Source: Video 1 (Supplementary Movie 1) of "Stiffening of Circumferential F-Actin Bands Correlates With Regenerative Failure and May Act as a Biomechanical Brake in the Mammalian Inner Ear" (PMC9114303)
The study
The authors measure the mechanical properties of the sensory epithelium of the utricle, a balance organ, in mice and chickens of several ages, using micropipette aspiration and atomic force microscopy.

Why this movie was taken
It illustrates one aspiration measurement. A cultured, explanted utricle is viewed edge-on by differential interference contrast (60x water objective, 37°C); there is no fluorescent marker. Species and age are not stated for this movie; the matching figure panel shows a newborn (P0) mouse. Single panel: tissue at left, glass aspiration pipette at right, touching the apical surface of the sensory epithelium. By protocol, suction is ramped from 0 to 30 cm H2O (about 3 kPa) over 10 s, then held for 10 s. Printed labels give time (0 to 20 s) and pressure. 201 frames, so about 0.1 s apart if evenly spaced, although the methods state 1 s. No scale bar; pipette inner diameter is 22.5 µm.

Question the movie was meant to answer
How does the apical surface of the epithelium respond to a defined suction, if at all, when, and by how much?

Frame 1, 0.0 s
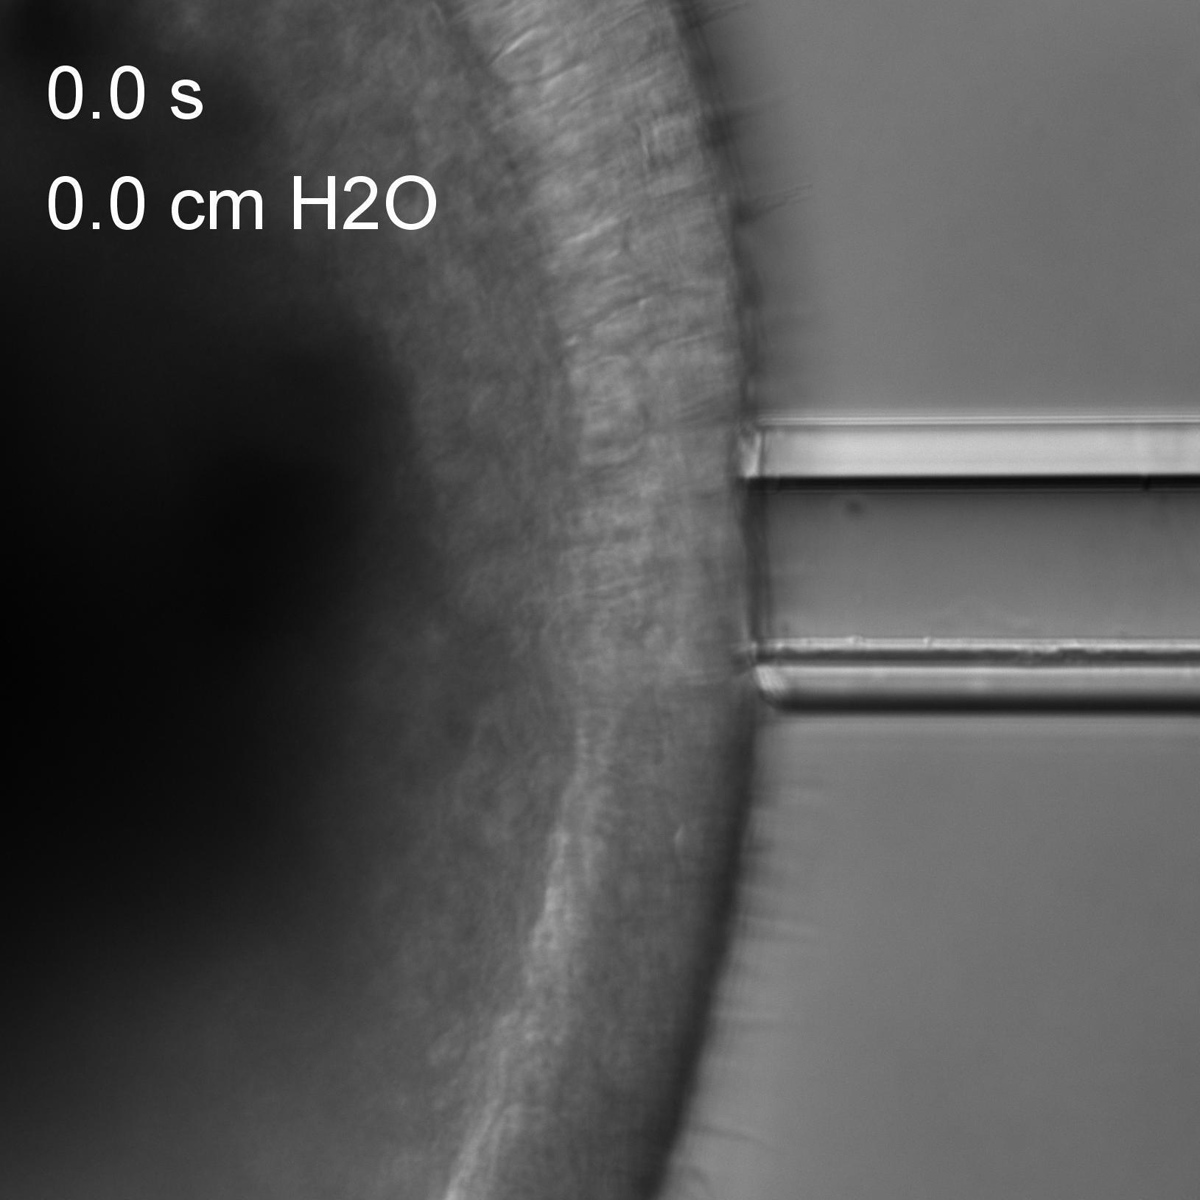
The utricle senses gravity and linear acceleration through a sheet of hair cells set among supporting cells, here folded so that we see it edge-on. Hair bundles, the stereocilia that gate transduction channels when deflected, project from the apical surface as fine bristles above and below the pipette. Beneath them, the epithelium forms a band of elongated cells, striated from apex to base and about 25 µm thick if scaled to the 22.5 µm pipette bore. The dense tissue deeper in is probably the underlying stroma. The otoconial membrane that normally loads the bundles is not visible, and was presumably removed.

Suction will pull on a patch probably several cells wide. Resistance should come from the apical junctions with their actin belts, the hair cells' cuticular plates, and the cell bodies beneath, so the bulge will report the combined stiffness of the sheet rather than that of one cell or structure. In other work, supporting cells' junctional actin belts thicken greatly as mammals mature, but remain thin in birds.

At zero pressure the epithelium is at its reference state: its surface runs smoothly across the pipette mouth with no tongue of tissue in the bore. Contact alone has not visibly indented it, although slight preloading cannot be excluded.

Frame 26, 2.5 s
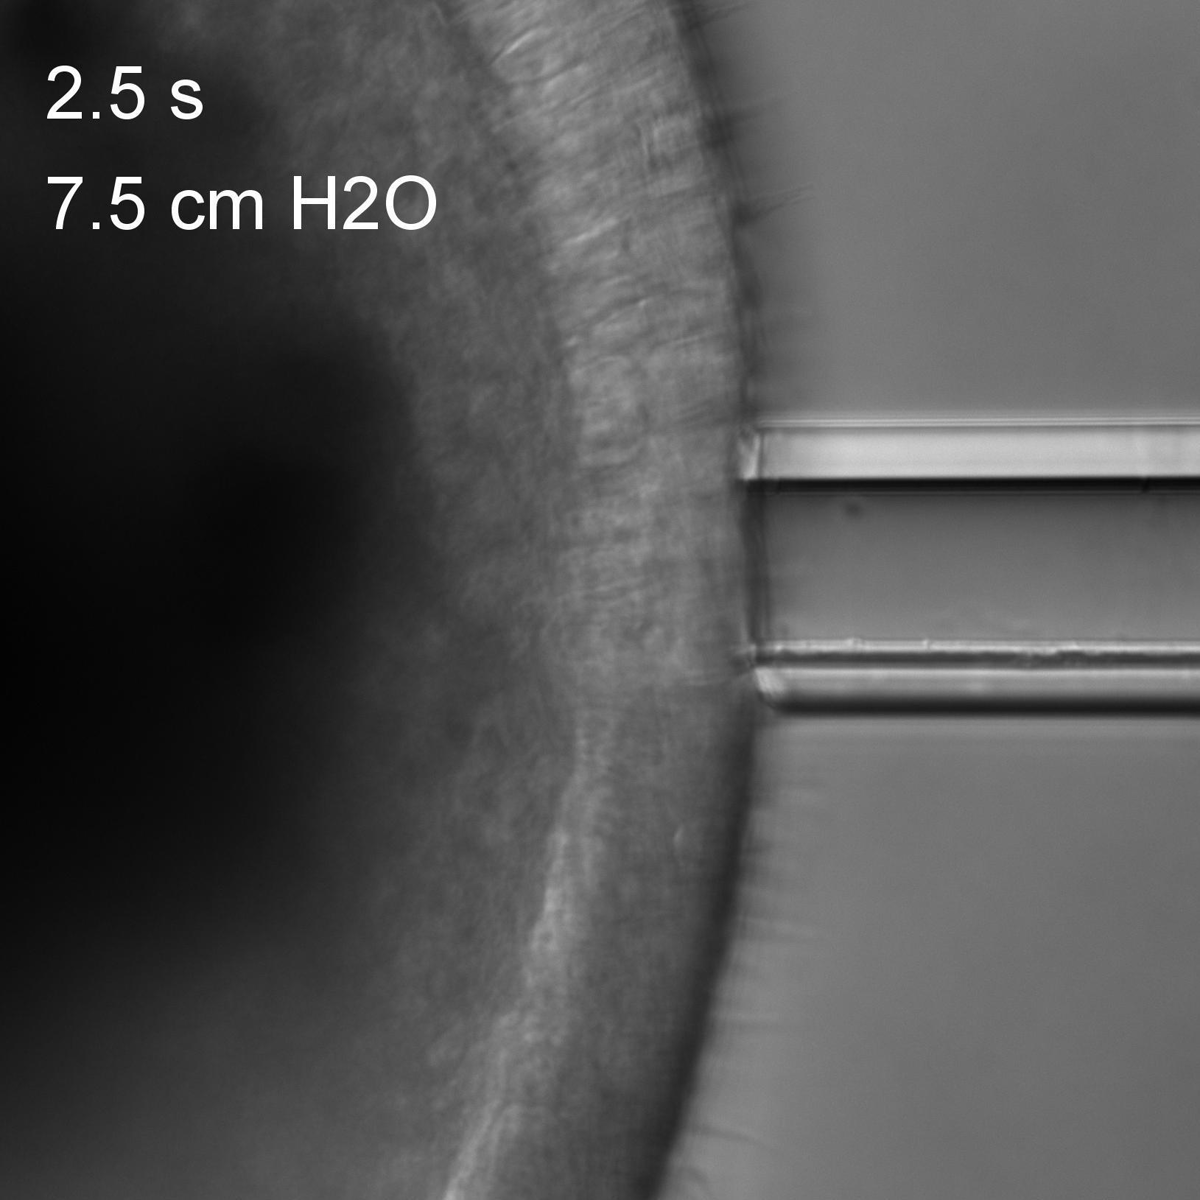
The epithelium holds its shape through the first quarter of the ramp. At 7.5 cm H2O, about 0.74 kPa, the apical surface still lies almost flat across the pipette mouth, and any bulge into the bore is under about 1 µm, too small to follow reliably. The cell striations beneath the mouth and the hair bundles beside it have not visibly shifted either, so the patch is not yet being drawn in measurably.

That suction pulls on the patch with roughly 0.3 µN, which is probably being shared among the junctional actin network, the cuticular plates and the tall cell bodies. If the full pressure reaches the tissue, so little displacement implies, on a simple half-space model, an effective modulus of at least about 8 kPa. An alternative is an imperfect seal, perhaps where bundles are caught under the rim, that lets fluid leak past and lowers the real load. A flat surface alone cannot separate these; how it deforms as suction rises should help.

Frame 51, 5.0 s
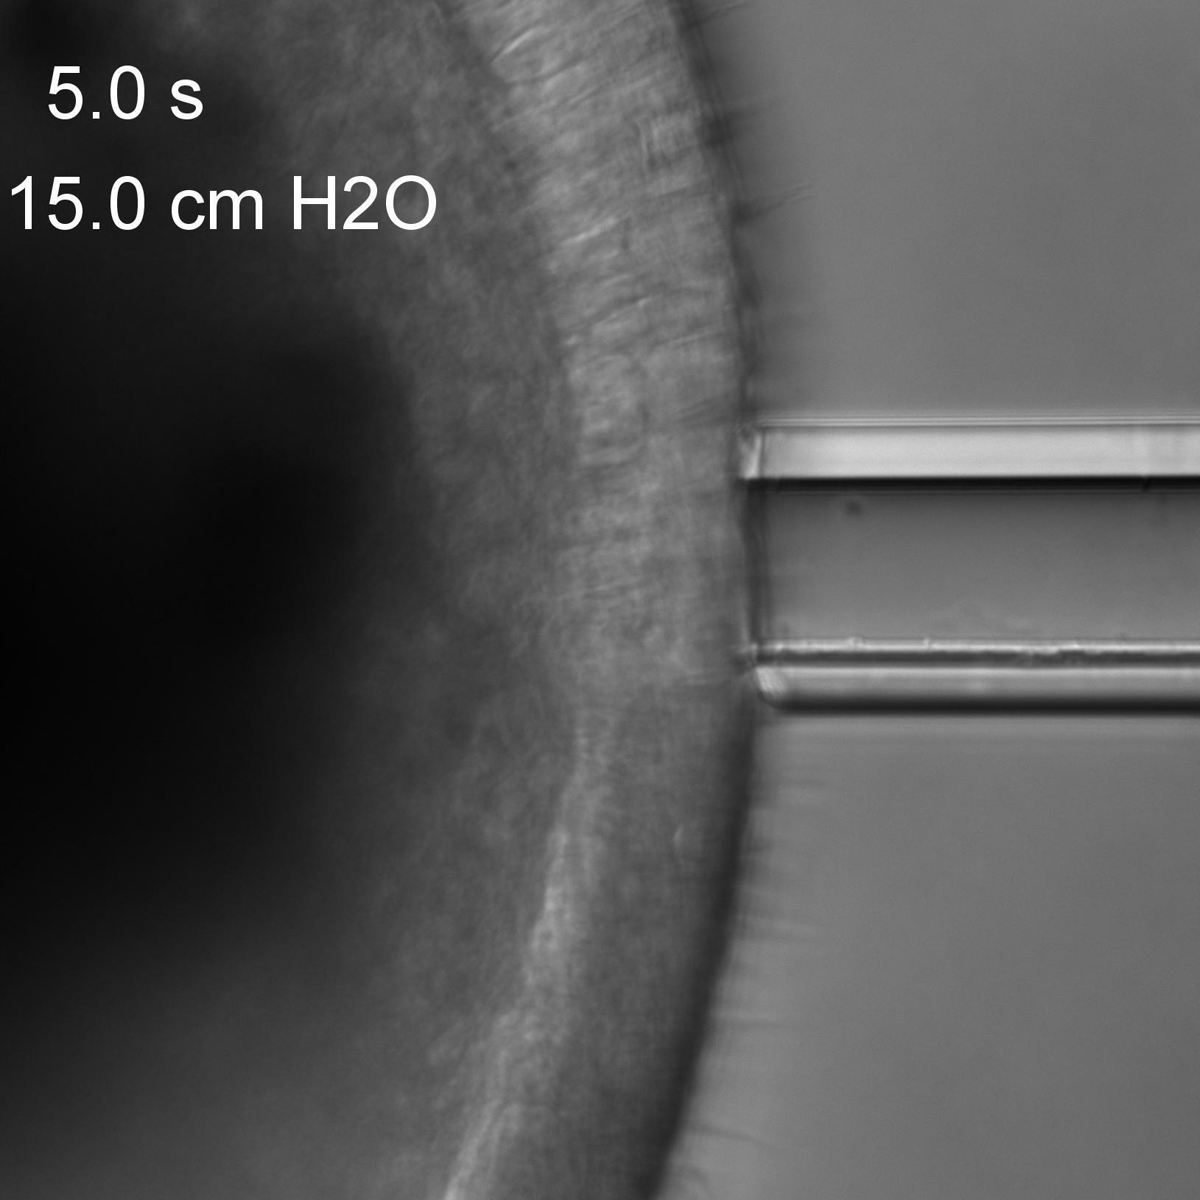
The epithelium still resists almost completely as suction doubles to 15 cm H2O, about 1.5 kPa or roughly 0.6 µN over the patch. At most, the apical surface begins to bow slightly into the pipette mouth. The displacement is about 1 µm or less, close to the limit of what can be measured here, and no tongue of tissue has formed. The cell striations beneath the mouth and the bundles beside it keep their positions, so the cells are not being visibly stretched or dragged in from the sides. There is no sudden yielding either, and so no sign of junctions tearing.

If the seal is good, the load is probably being carried elastically. With twice the pressure and still 1 µm or less of displacement, the half-space model raises the lower bound on the effective modulus to roughly 15 kPa. That lumps the apical actin network together with the deeper tissue, and leakage at the rim would lower it.

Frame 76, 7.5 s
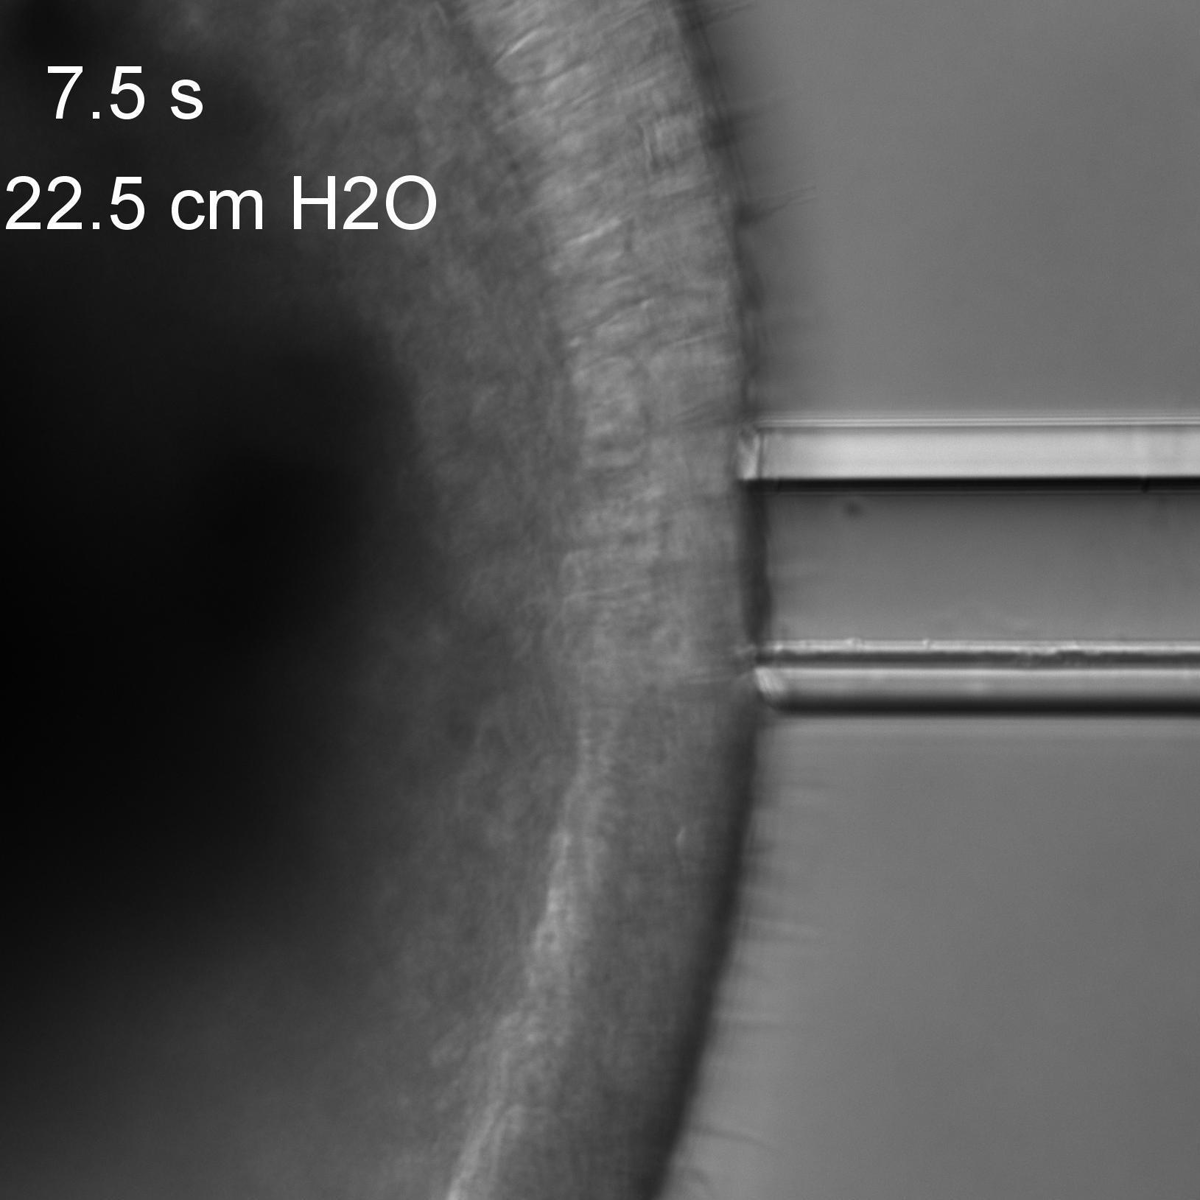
The epithelium is now yielding measurably. As suction rises to 22.5 cm H2O, about 2.2 kPa, the apical surface spanning the pipette mouth bows into the bore as a shallow cap, roughly 1 to 2 µm further out than at rest, though the rim's shading hides its exact starting line. It advances gradually, becoming clear only late in this interval, with no jump that would suggest torn junctions or a detached cell. The bulge is confined to the mouth, but the pull already reaches further: from about 6 s the flanking epithelium and the stroma shift some 0.3 to 0.4 µm toward the pipette, and the cells beneath the mouth slightly more.

Suction is therefore reaching the tissue, which weakens the idea that leakage explains the earlier flatness, although a partial leak remains possible. The apical actin network is probably being bent and stretched slightly as the tall cells beneath lengthen, while the whole explant also gives a little. With about 0.9 µN on the patch, the half-space model gives an effective modulus of roughly 10 to 25 kPa, overlapping my last bound. Whether this strain is elastic or includes creep should emerge during the hold.

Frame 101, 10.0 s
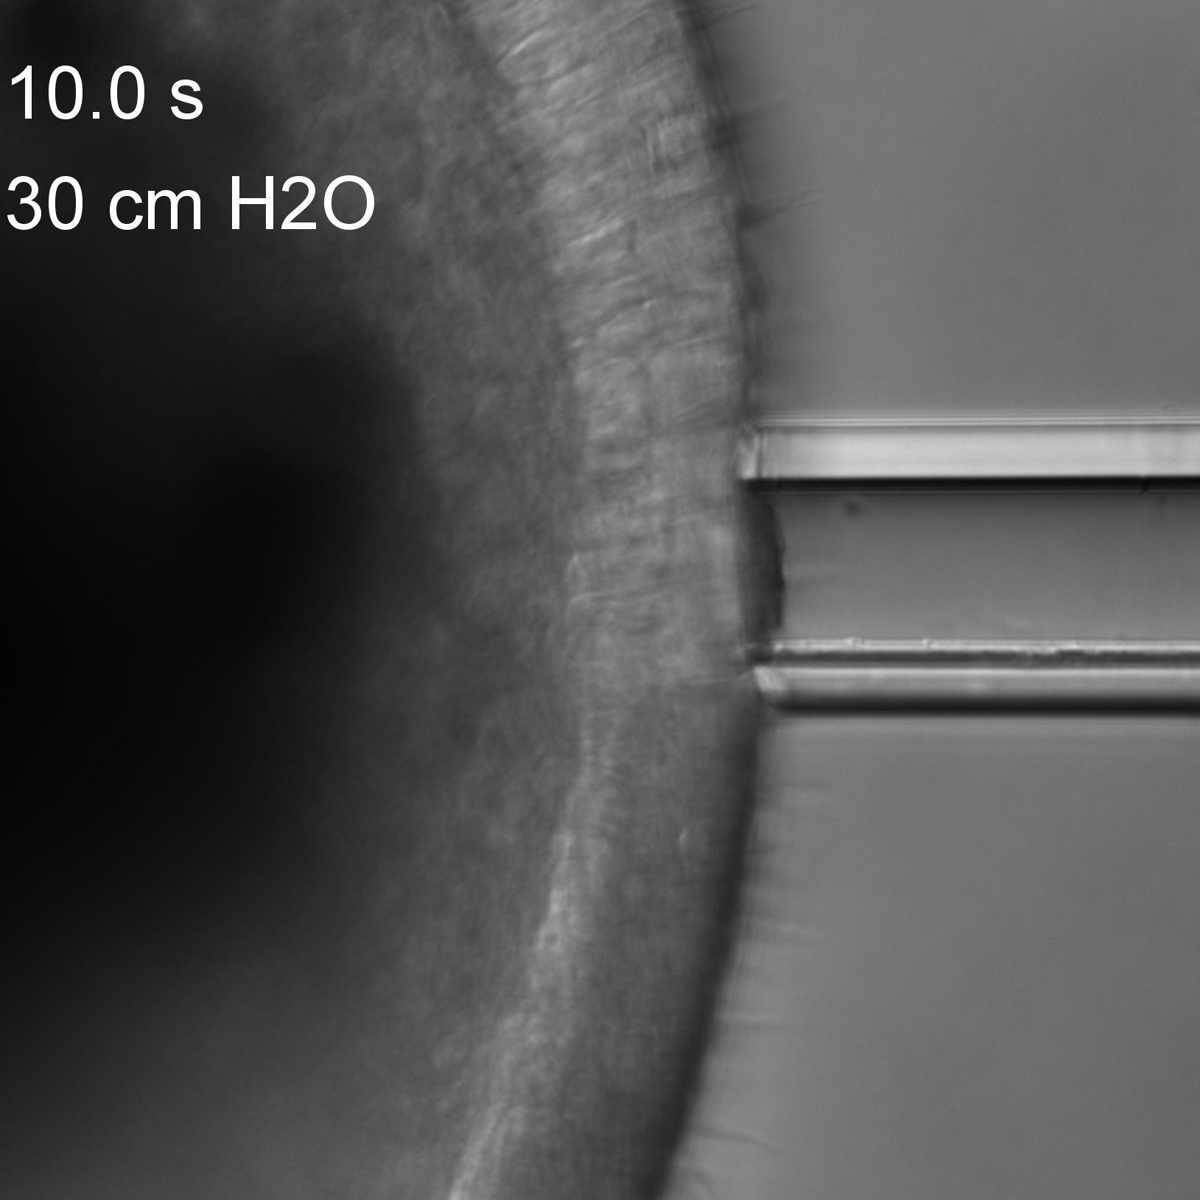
The epithelium is now being drawn more readily into the pipette. As suction reaches its 30 cm H2O peak, about 2.9 kPa or 1.2 µN over the patch, the apical surface forms a rounded cap roughly 3 to 5 µm beyond rest. It advances smoothly and the surface stays continuous, so there is no sign of rupture, although by 10.0 s its outline is slightly uneven, with one faint bump. Cell features beneath the mouth shift about 0.5 to 0.6 µm toward it in this interval and the flanking epithelium and stroma about 0.3 µm, so the cell bodies are probably stretching and sharing the load while the surrounding tissue gives a little.

Pressure rose by a third but displacement roughly doubled or more, so the response is not simply linear. Delayed viscoelastic strain, a rim seal that improves as tissue fills the mouth, or relief of compression from initial contact could each explain this. The half-space estimate falls to about 7 to 11 kPa, and the early, near-flat frames probably made the tissue look too stiff. Further advance at constant pressure would point to creep.

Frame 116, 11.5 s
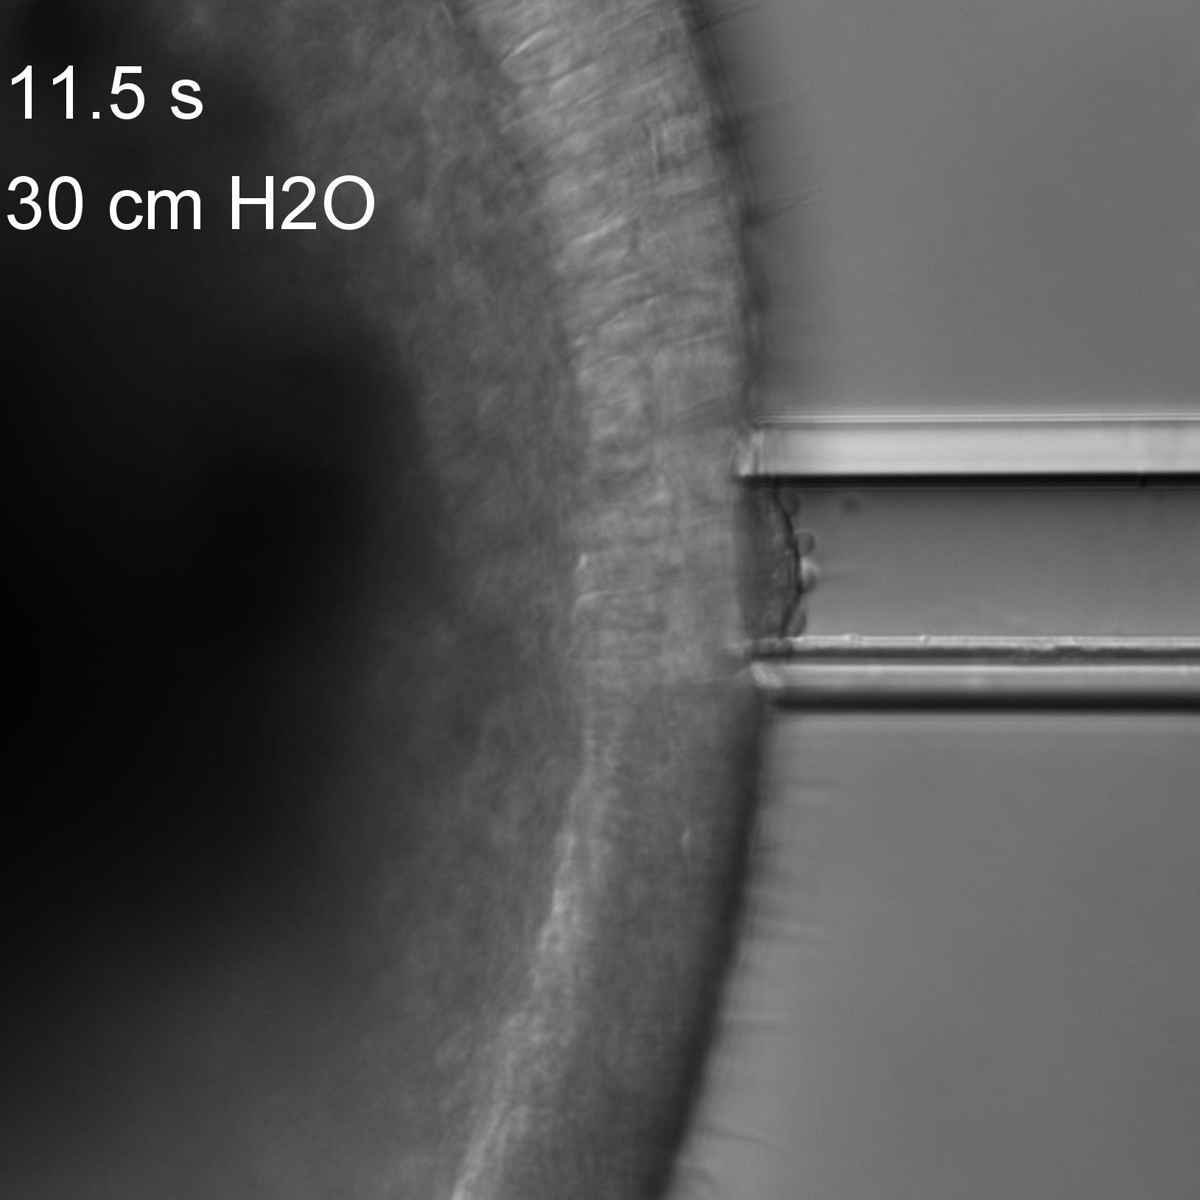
The epithelium goes on advancing into the pipette at constant pressure, partly in one abrupt step, and its apical surface blebs. The cap gains about 2 µm in 1.5 s, reaching roughly 5.5 to 7 µm beyond rest. Much of that comes at about 10.7 s, when it lurches some 1.5 µm between frames, partly springs back and settles within about 0.4 s. The flanks and stroma lurch about 0.4 µm with it while the pipette stays still. A pressure transient, a slip of the explant or a suddenly better seal could each do this, so not all of the advance is creep. Over the interval the basal ends beneath the mouth move nearly 1 µm and the flanks about 0.4 µm, so the pull reaches well beyond the patch.

A small protrusion is clear by 10.3 s, and several, about 1.5 to 3 µm across, swell from the cap after the lurch. They are probably blebs, where suction peels membrane from the actin cortex and cytosol flows in. Whether hair cells or supporting cells form them is unclear; cell apices herniating between stiffer junctions would look similar. The sheet remains continuous. Tissue strain should be read at the cap, not the bleb tips, and a purely elastic modulus is now less meaningful.

